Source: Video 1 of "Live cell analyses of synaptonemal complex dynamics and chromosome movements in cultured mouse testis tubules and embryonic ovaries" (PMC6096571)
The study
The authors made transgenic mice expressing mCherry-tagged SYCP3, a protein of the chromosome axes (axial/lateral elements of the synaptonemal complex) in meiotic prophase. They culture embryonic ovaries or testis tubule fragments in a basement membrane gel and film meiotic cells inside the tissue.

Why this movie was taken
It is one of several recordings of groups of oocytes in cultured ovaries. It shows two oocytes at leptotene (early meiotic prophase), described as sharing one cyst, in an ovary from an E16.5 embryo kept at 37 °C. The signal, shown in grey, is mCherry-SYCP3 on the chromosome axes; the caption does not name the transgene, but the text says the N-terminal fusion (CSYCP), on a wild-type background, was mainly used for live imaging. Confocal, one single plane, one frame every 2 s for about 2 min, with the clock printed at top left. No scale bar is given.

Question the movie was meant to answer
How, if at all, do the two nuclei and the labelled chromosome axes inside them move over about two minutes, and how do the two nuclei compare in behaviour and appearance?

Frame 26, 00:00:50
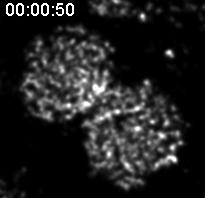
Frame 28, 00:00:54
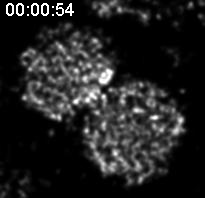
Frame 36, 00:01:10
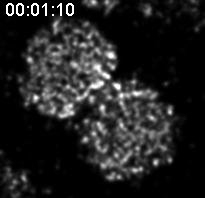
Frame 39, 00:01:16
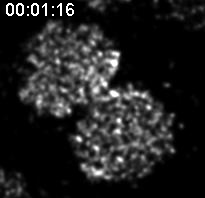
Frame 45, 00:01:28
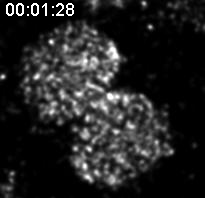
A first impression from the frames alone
Axes in both nuclei converge on the same contact point, like two facing, mirrored bouquets. Seen: at 1:10 two rods in the upper nucleus point toward the contact. Directly opposite, the lower nucleus has a bright spot with two axes running away from it, one along the rim and one inward. At 1:12 a straight thread runs inward from the lower spot and is gone by 1:14. A narrow dark gap remains between the nuclei at nearby times. Known: telomeres cluster at the envelope near the centrosome in bouquet stages, and in zebrafish oocytes the bouquet lines up with the cytoplasmic bridge. Inference: the contact could mark a shared polarity site, such as a bridge or paired centrosomes, toward which both nuclei transiently gather axis ends. Chance overlap in one plane remains a strong alternative.

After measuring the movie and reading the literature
Chromosome threads meeting between two nuclei: little above chance
In one pair of neighbouring mouse egg-cell nuclei, chromosome threads on both sides briefly point at the same contact spot, but the moment is little better than chance; the clearer pattern is that both nuclei have unusually bright edges facing each other for the first 40 seconds, which resembles the facing chromosome 'bouquets' the authors already reported at a later stage.

In early meiosis chromosome ends attach to the nuclear envelope, move along it, and may gather into a 'bouquet'. The first reader saw axes in two neighbouring oocyte nuclei aim at one contact point at 1:10-1:12 and asked whether a shared bridge or centrosome pair draws ends from both sides.

The picture exists, once, in one pair of nuclei. Frame 36 has two rods above and a spot with two axes below; frame 37 has a straight inward thread, gone in frame 38. A dark gap lies between.

It is not a special moment. Frames 36 and 37 rank tenth and twentieth of 60 for two-sided convergence, and 10% and 27% of random non-contact rim pairs do as well; synthetic fans are found, but power is modest. Contact brightness is ordinary: in frames 31-40, 94 of 169 pairings of other rims are as bright. The two nuclei's facing signals do not rise together.

The stronger pattern comes earlier. In frames 1-20 none of 169 pairings of other rims, added together, is as bright as the contact. Bright rim patches then shift: the upper one moves about 80 degrees off the contact, one lower patch passes it and a second arrives. The rods and spot of frame 36 lie on or near these moving patches, so I read the mirrored look as a passing arrangement.

What moves the patches is not known. I expected nuclear rotation, but the rest of the upper nucleus did not turn with its patch, and the lower nucleus turned at speeds that do not match. Sliding along the envelope, tilting and ends entering the plane all remain. That the spots are telomeres is inferred.

The general idea is already the authors': bouquets in one syncytium always appear to face each other, look 'kissing', and may be linked by microtubules through bridges (Figs 5, 6, S6). Other movies agree only in part. In video 4 the upper nucleus faces its partner in 5 of 5 frames, the lower in 2 of 5; in video 3, two of three nuclei do so above chance; in video 2 neither does. In zebrafish the bouquet centrosome sits by the bridge.

What is left is one pair, labelled leptotene with telomeres said to be dispersed, that has facing bright rims for about 40 s. The pair may simply be entering zygotene. Three-dimensional live telomere and centrosome labels with a bridge marker would decide it.

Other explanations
1. Chance overlap of axes in one plane for the frame 36-37 picture (about 25%). For: 10-27% of null rim pairs score as high. Against: cannot explain the early facing excess.
2. Both nuclei gather ends at a shared bridge or centrosome at 1:10 (about 10%). For: rods and spot on both sides of a gap; authors say bouquets in one syncytium always face each other. Against: not a peak in brightness or convergence; facing signals not correlated.
3. Optical summing of touching rims (about 5% for frames 35-37; sufficient for contact brightness in frames 31-60). Against at 36-37: dark gap; against early: 0 of 169.
4. Rotation of the whole nuclei carries fixed patches: possible, but not supported for the upper nucleus and speed-mismatched in the lower.
5. A partner-facing site that holds ends for tens of seconds, then lets them go: not excluded for frames 1-22, one pair, no marker.

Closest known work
Nearest: PMC6096571 (source, opened). Same: bouquets of cyst-mates face each other; bridge hypothesis. Differs: zygotene nuclei, stacks every 10 min over hours. Left as new: one pair labelled leptotene with facing bright rims for about 40 s that then shift.
PMC4704784 (opened): zebrafish; centrosome faces the telomere cluster and coincides with the bridge; fixed tissue.
PMC10323243 (opened at passages): zebrafish cysts, centrosomes adjacent to last-division bridges.
PMC4263375 (opened at passages): mouse spermatocytes; rotation in leptotene/zygotene, transient telomere gathering near the MTOC; single cells.
PMC13226715 (opened at passages): nuclear rotation in cultured fetal mouse germ cells; passages read do not cover bouquet orientation.
PMC13596425 (preprint, passages): fetal prophase movements and bouquet; no partner orientation in passages read.
PMC12978699 and PMC9708067 (passages): mouse cyst polarity; passages read say nothing of telomere orientation.

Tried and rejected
Whole-nucleus rotation as the carrier of the patches, my first reading: tested on the rim outside the bright half and on the interior, not supported in the upper nucleus, mismatched in the lower. First circle fits overlapped, refitted. First orientation test had a weak positive control (0.20 to 0.29) and was replaced. Frame splicing: consecutive correlations 0.68-0.82, none near 1; frame mean falls from 37.2 to 30.9, and about 390-590 pixels per frame are saturated, so ratios are compressed. Time-locking of the two nuclei: none. Rim patterns decorrelate over about 10-20 s (0.19 and 0.04 at lag 5), so frame counts are not independent. The superposition null uses other rims of the same pair, so it speaks only for this pair.

